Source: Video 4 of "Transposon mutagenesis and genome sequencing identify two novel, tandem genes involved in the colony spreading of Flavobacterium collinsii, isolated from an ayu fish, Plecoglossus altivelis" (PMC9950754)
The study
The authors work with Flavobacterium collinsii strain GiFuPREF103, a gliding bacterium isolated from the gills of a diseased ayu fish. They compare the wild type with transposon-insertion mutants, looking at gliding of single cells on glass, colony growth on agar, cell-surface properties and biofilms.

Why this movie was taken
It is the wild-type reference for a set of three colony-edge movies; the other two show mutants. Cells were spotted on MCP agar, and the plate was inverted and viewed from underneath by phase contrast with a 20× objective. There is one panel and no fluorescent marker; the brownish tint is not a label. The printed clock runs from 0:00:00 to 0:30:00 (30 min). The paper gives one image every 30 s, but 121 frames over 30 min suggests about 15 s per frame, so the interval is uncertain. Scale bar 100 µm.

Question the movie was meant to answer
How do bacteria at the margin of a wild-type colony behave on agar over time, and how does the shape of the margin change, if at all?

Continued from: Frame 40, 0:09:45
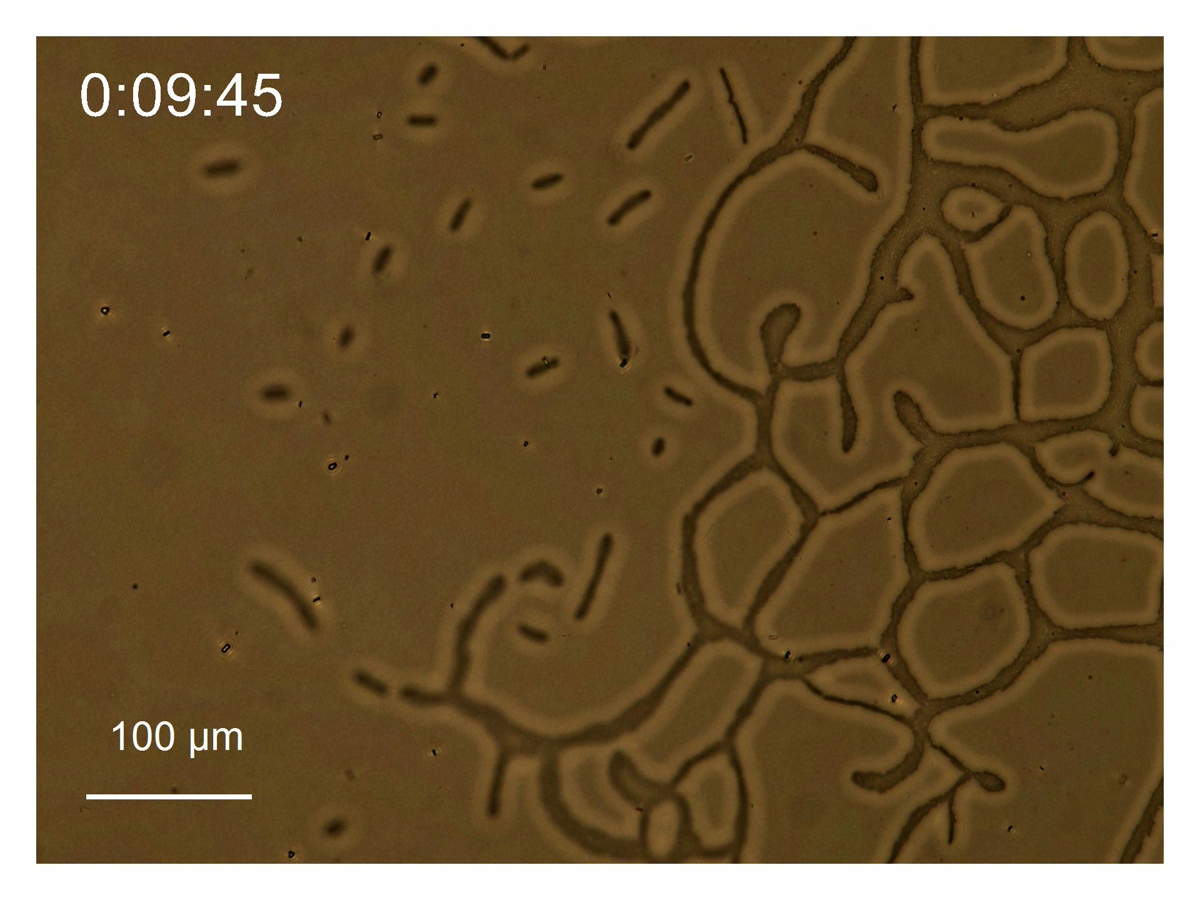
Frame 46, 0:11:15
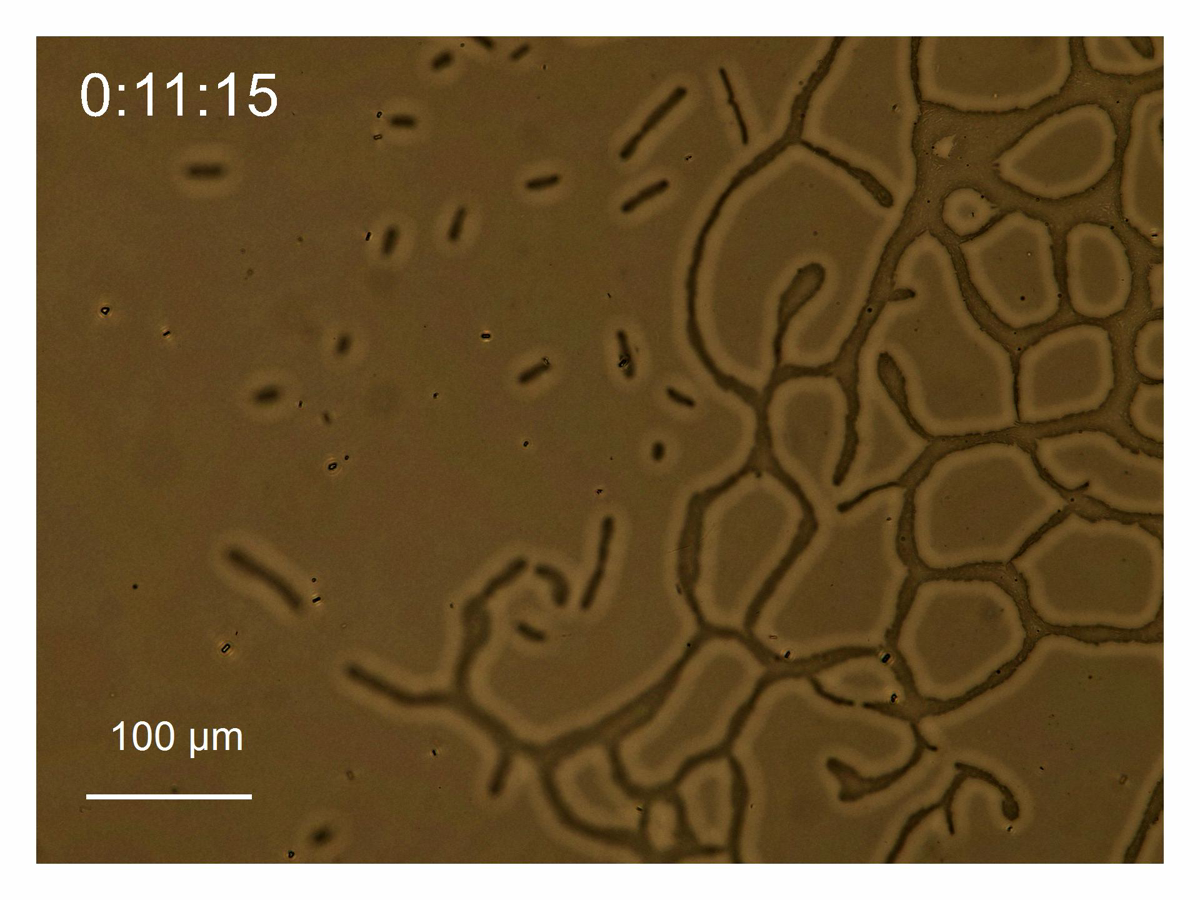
Cells in well-stocked arms keep gliding outward while thin links fail, so the network gains fingers as it loses cross-connections. The stalked club in the large outer loop lengthens by about 30 µm (near 20 µm/min) and keeps its broad head. The interior finger and the branch facing it each advance about 20–25 µm. Meanwhile the thin strand beneath them snaps at its node by 10:30, and the node's sharp bend relaxes. That suggests the link had been under tension, probably from adhesion or the liquid film. Two more thin links break lower on the margin, isolating a branched fragment.

Recapture continues: a detached group joins the outermost arm by 10:30, and a blunt finger near it bridges to the trunk.

Farther inside, cell sheets pinch an elongated loop in two by 11:00, and the smaller part is nearly covered by 11:15. Open agar can therefore be refilled from thick reserves, too quickly for growth. The leading detached strand moves another 15 µm or so outward.

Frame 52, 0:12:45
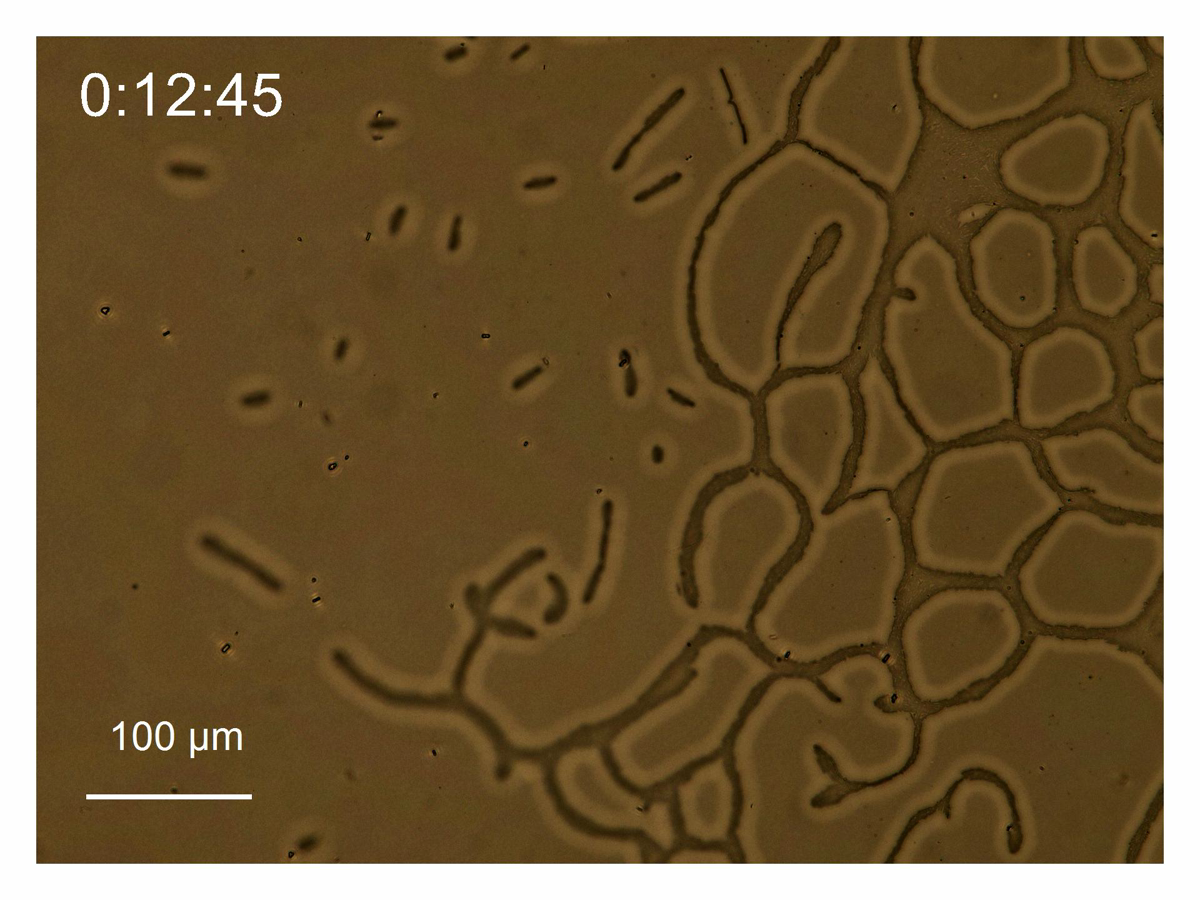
Cells continue to trade one link for another, and fingers that reach a neighbour become thin bridges. The thick-ended branch in the large outer loop meets the trunk between about 11:30 and 12:00 and then slims, so its packed cells have probably drained into the trunk. The two interior fingers also make contact: one captures the free end of the strand that snapped near 10:30, and the other joins the trunk by about 12:15. A broken strand can thus be repaired through a new partner.

In the leading ring, the outer wall thins at its foot and parts by 12:00, and the gap widens to roughly 15 µm as the end becomes blunt. Lower on the margin, the link that broke near 11:00 opens to a similar width as its ends draw back and thicken, consistent with cells packing away from the break.

The stalked club advances about 28 µm (near 19 µm/min), narrowing as it goes. A side branch of the outermost arm captures a detached group by about 12:30, while the leading detached strand moves some 18 µm outward. Interior cell sheets almost fill one small opening.

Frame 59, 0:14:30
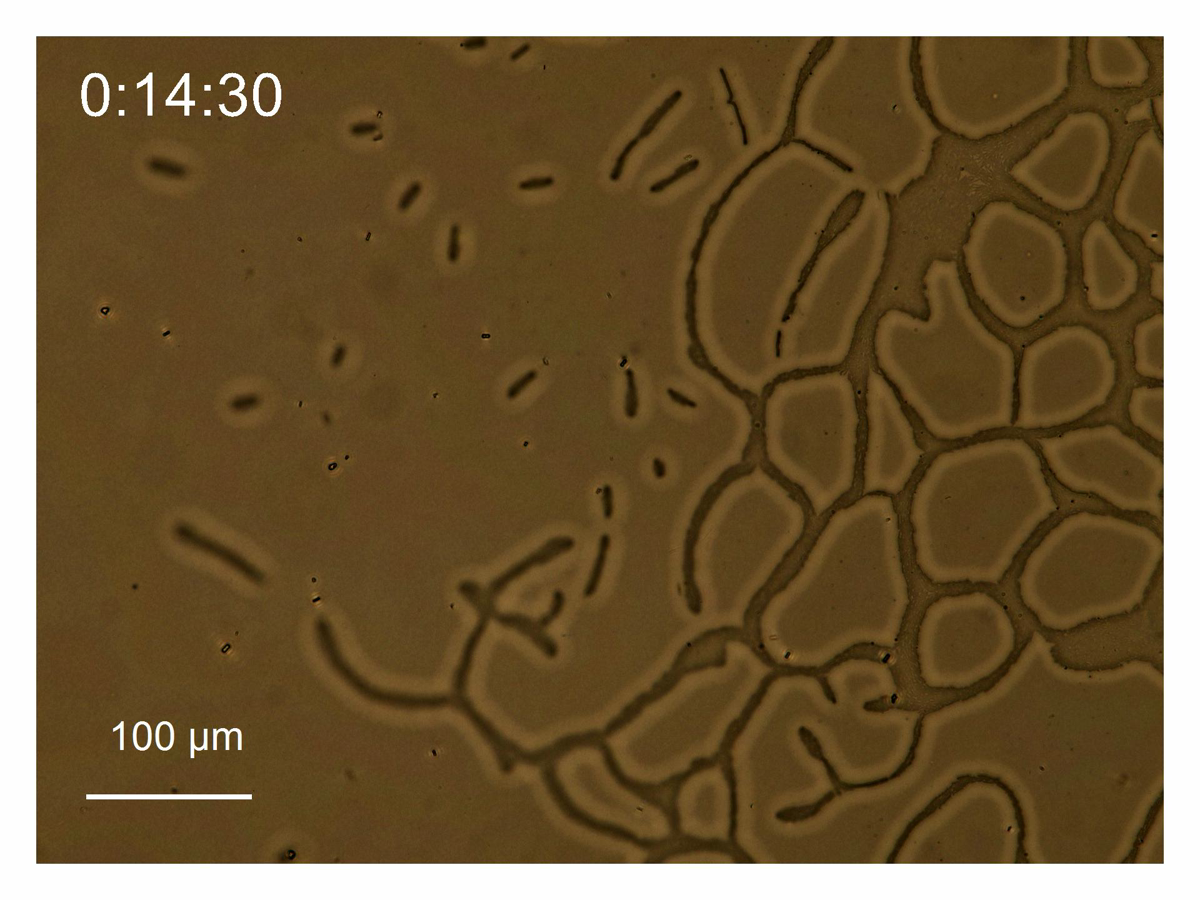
The cells again spend thin links to supply moving heads and thick trunks. The stalked club advances about 22 µm, slowing to roughly 13 µm/min, while its stalk thins and breaks near its base by 14:00, stranding a short fragment. The head probably outran its supply of cells. The outer loop's upper link also parts from its trunk by about 13:30, and the gap widens to roughly 25 µm, consistent with further gliding or pull from the liquid film.

Better-stocked regions gain ground. The pointed interior strand fuses with the neighbouring wall by 13:00 and makes a thick junction, while a small stub beside the trunk broadens into a blunt lobe, probably as cells from the sheet behind join it. Both tips of a forked branch extend, by about 15 and 23 µm.

Farther out, a thin detached strand splits by 14:00, but the hooked fragment rejoins its branch. The outermost arm advances about 20 µm and the leading group about 15 µm, so outward spread continues despite breakage.

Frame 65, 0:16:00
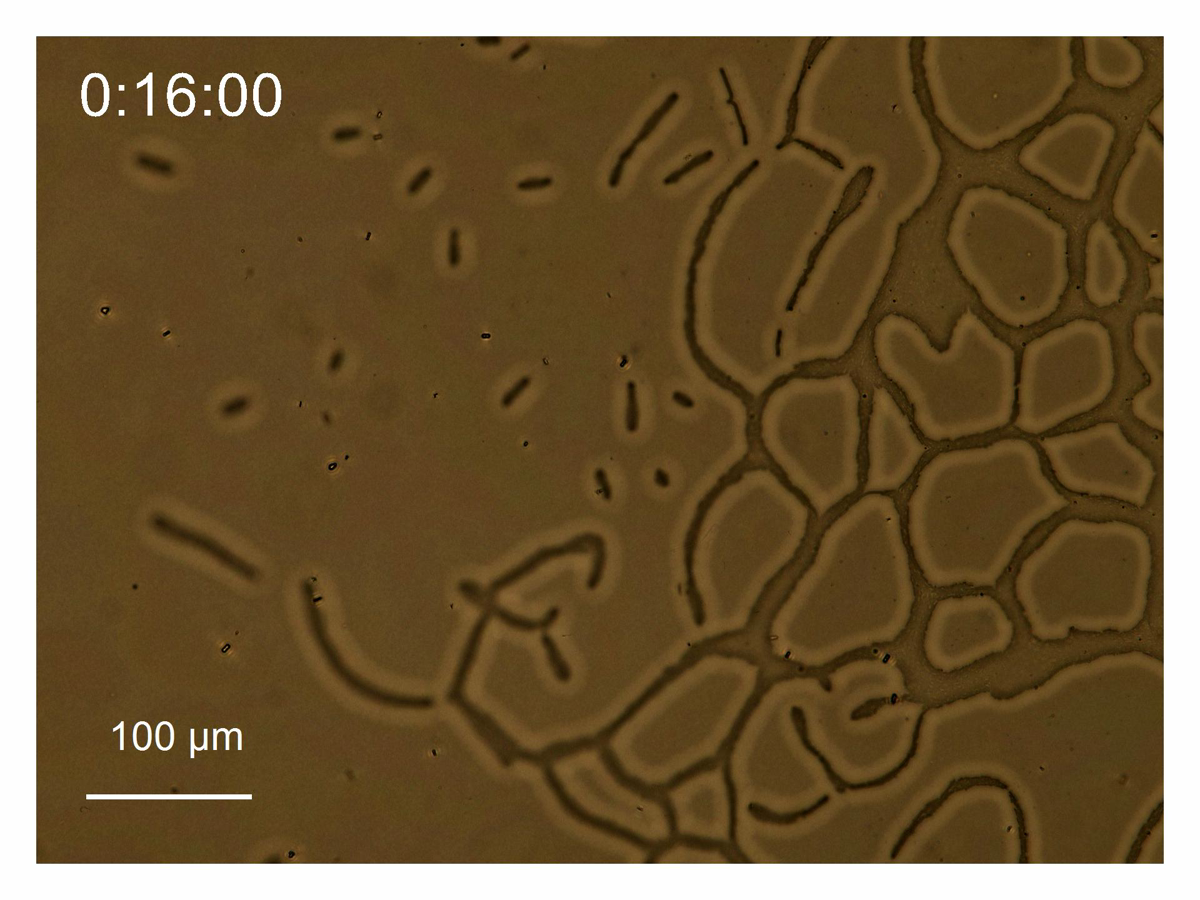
The colony now behaves differently by depth: interior cells fill sharp recesses of bare agar, while outer arms outrun their links. The sheet fills a narrow agar notch, advancing about 30 µm, and the lobe beside it moves roughly 20 µm. A pointed recess on the lower trunk fills by a similar amount, the edge straightens, and one small round opening shrinks. Cells probably glide in from thick reserves, and the preference for tight corners suggests that surface tension of the liquid film also shapes the edge. Below the leading ring, a thick step of cells slides along the outer trunk at about 20 µm/min and merges into the node by about 15:30, so packed groups also travel within well-filled strands.

Farther out, the outermost arm advances about 24 µm (near 16 µm/min) and parts from its node by 16:00. The large outer loop's long wall also breaks at its upper end, and the forked branch sheds a thick tip. The severed club still advances about 15 µm, so its cells need no link to the colony to move. Another branch recaptures a detached group by 15:45, while the leading strand's outer end gains about 15 µm.

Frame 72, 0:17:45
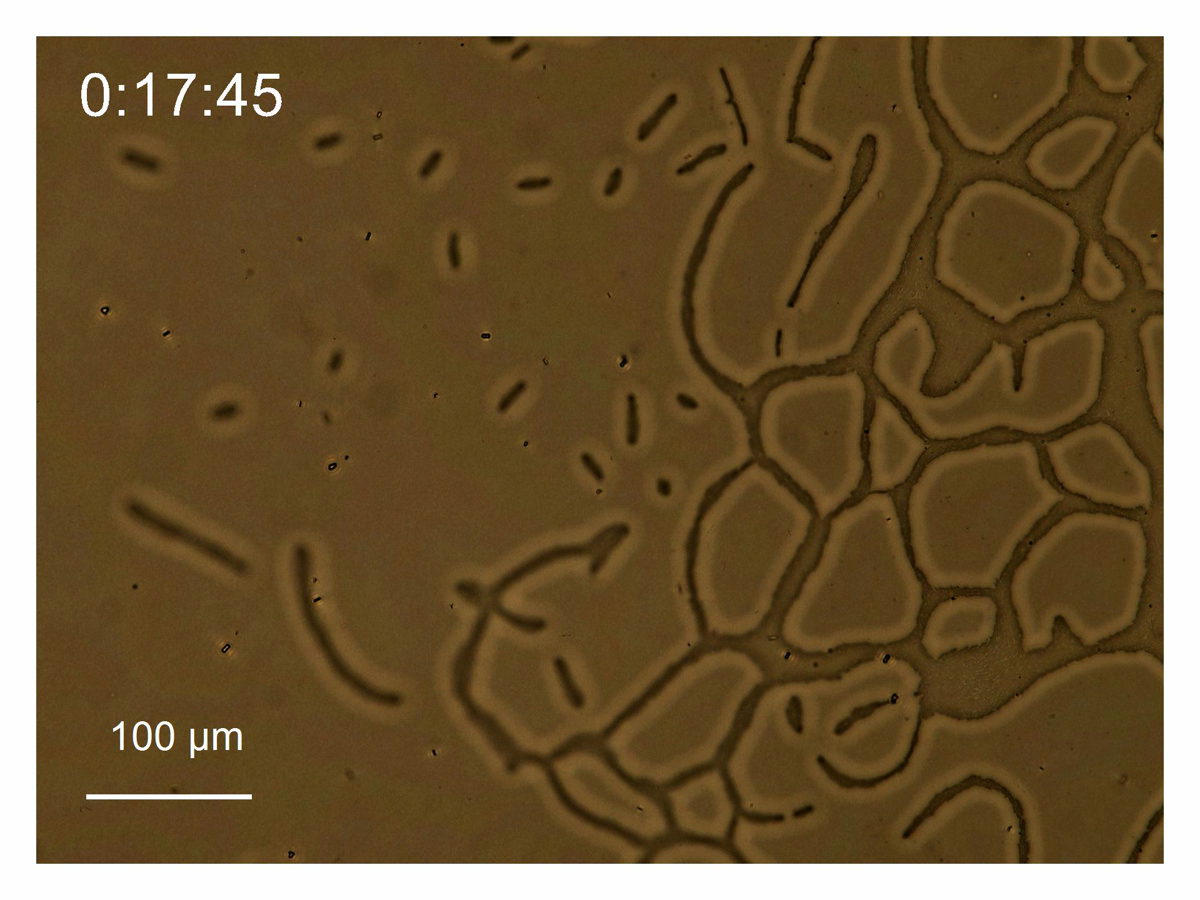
Cells from the thick interior trunks keep advancing on bare agar, while a thin partition between loops gives way. The interior sheet drives its blunt lobe about 28 µm farther (near 16 µm/min). Beside the lobe, the partition parts at its foot by 17:15 and two loops merge, leaving a spike on the upper trunk. Some cells probably drained out of the partition into its better-stocked junctions. New fingers also arise deep in the network: one rises from the lower trunk into an agar opening by 17:00, while two nearby openings shrink.

Detached cells differ in how they move. The freed outermost arm glides as a unit, both ends by roughly 17–20 µm along its curved axis, which now carries it mainly parallel to the margin rather than away from it. The severed club advances about 18 µm at its head but leaves its tail in place, so it stretches, perhaps because its rear cells are less motile or held more firmly.

The long detached strand splits by 16:30, whereas the leading ring's outer wall rejoins its trunk by about 17:00.

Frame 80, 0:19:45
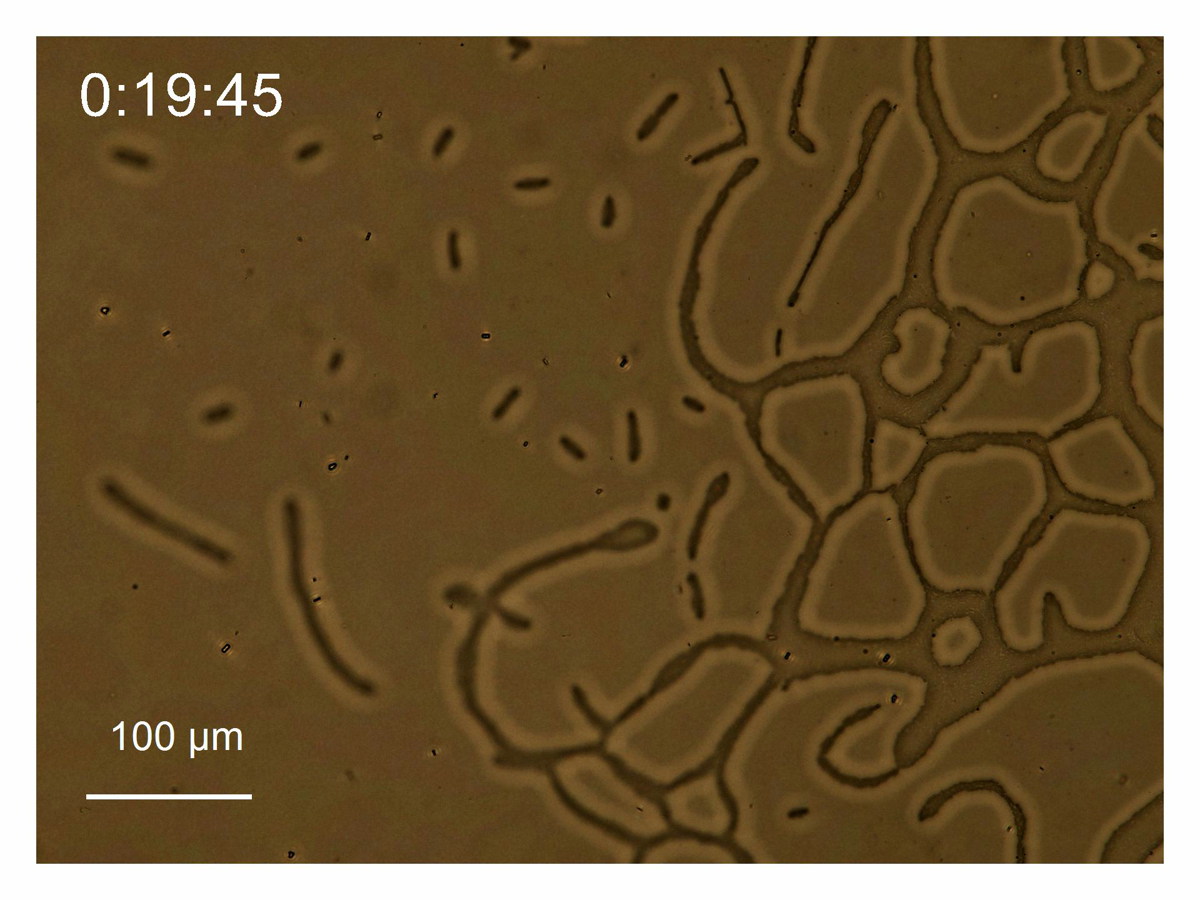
Cells from well-stocked interior regions close gaps while a lightly supplied outer wall falls apart. The interior lobe reaches the wall opposite by 18:30 and seals off a small loop, whose side later bulges inward. A second blunt lobe pushes out of the lower trunk, broad and densely filled, following the thin strand attached there. Two nearby openings shrink and round up, consistent with cells gliding in while the film's surface tension shapes the edge.

The leading ring's outer wall parts at its upper end by about 18:00. Its free end becomes blunt, its middle breaks by 19:30, and its foot detaches by 19:45, leaving two free groups. Cells probably cluster within the strand and drain its thin stretches, so an intact loop wall can itself produce detached groups.

Capture continues: one group merges into the trunk, another joins a strand node, and the forked tip folds into a tiny loop. The severed club's head gains about 23 µm while its tail stays put. Both long leading strands glide along their axes, by about 20 and 28 µm; the first still moves outward, the second runs mainly parallel to the margin.

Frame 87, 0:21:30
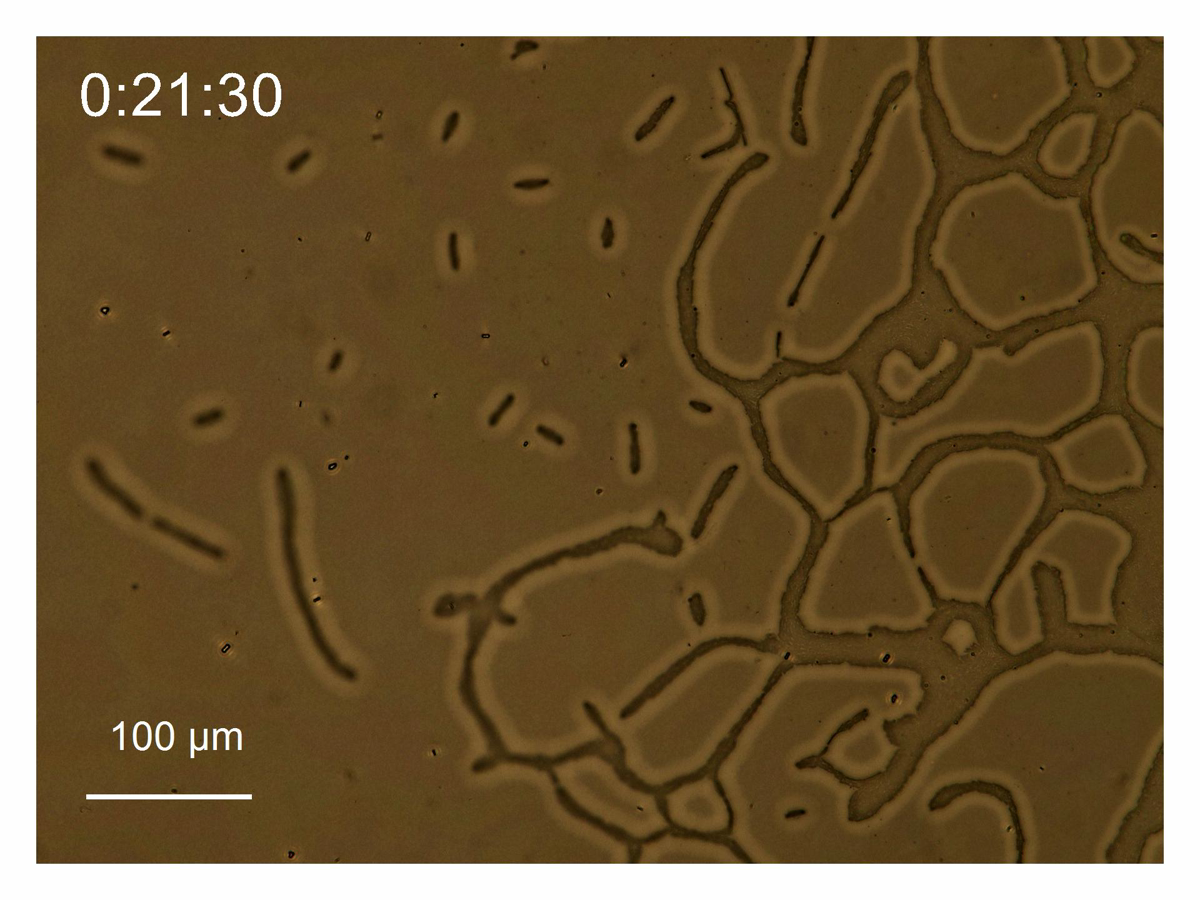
Interior cells are closing some agar openings while thin walls elsewhere empty and snap. One small round opening disappears by about 21:15 and another keeps shrinking. The kidney-shaped opening is invaded from one side and reduced to a narrow hook, as cells probably glide in from the surrounding trunks. The blunt lobe of the lower trunk drives about 40 µm farther (near 23 µm/min) along the strand it joins, a broad advance fed from the thick trunk behind.

Meanwhile, the partition beside a small triangular loop parts at its foot by about 20:00, merging the loop with its neighbour, and its stub draws into the sheet by 21:00. A nearby wall thins and breaks by about 21:15, and one outer loop opens. The stub noted earlier is absorbed into its wall, leaving a smoother edge, consistent with surface tension.

The stretching severed club snaps by about 21:15: its head gains about 20 µm and leaves its rear in place. This supports the idea of uneven motility or anchorage within a group. The arm with the folded tip captures a tiny group, while one leading strand splits yet its halves remain aligned and glide outward.

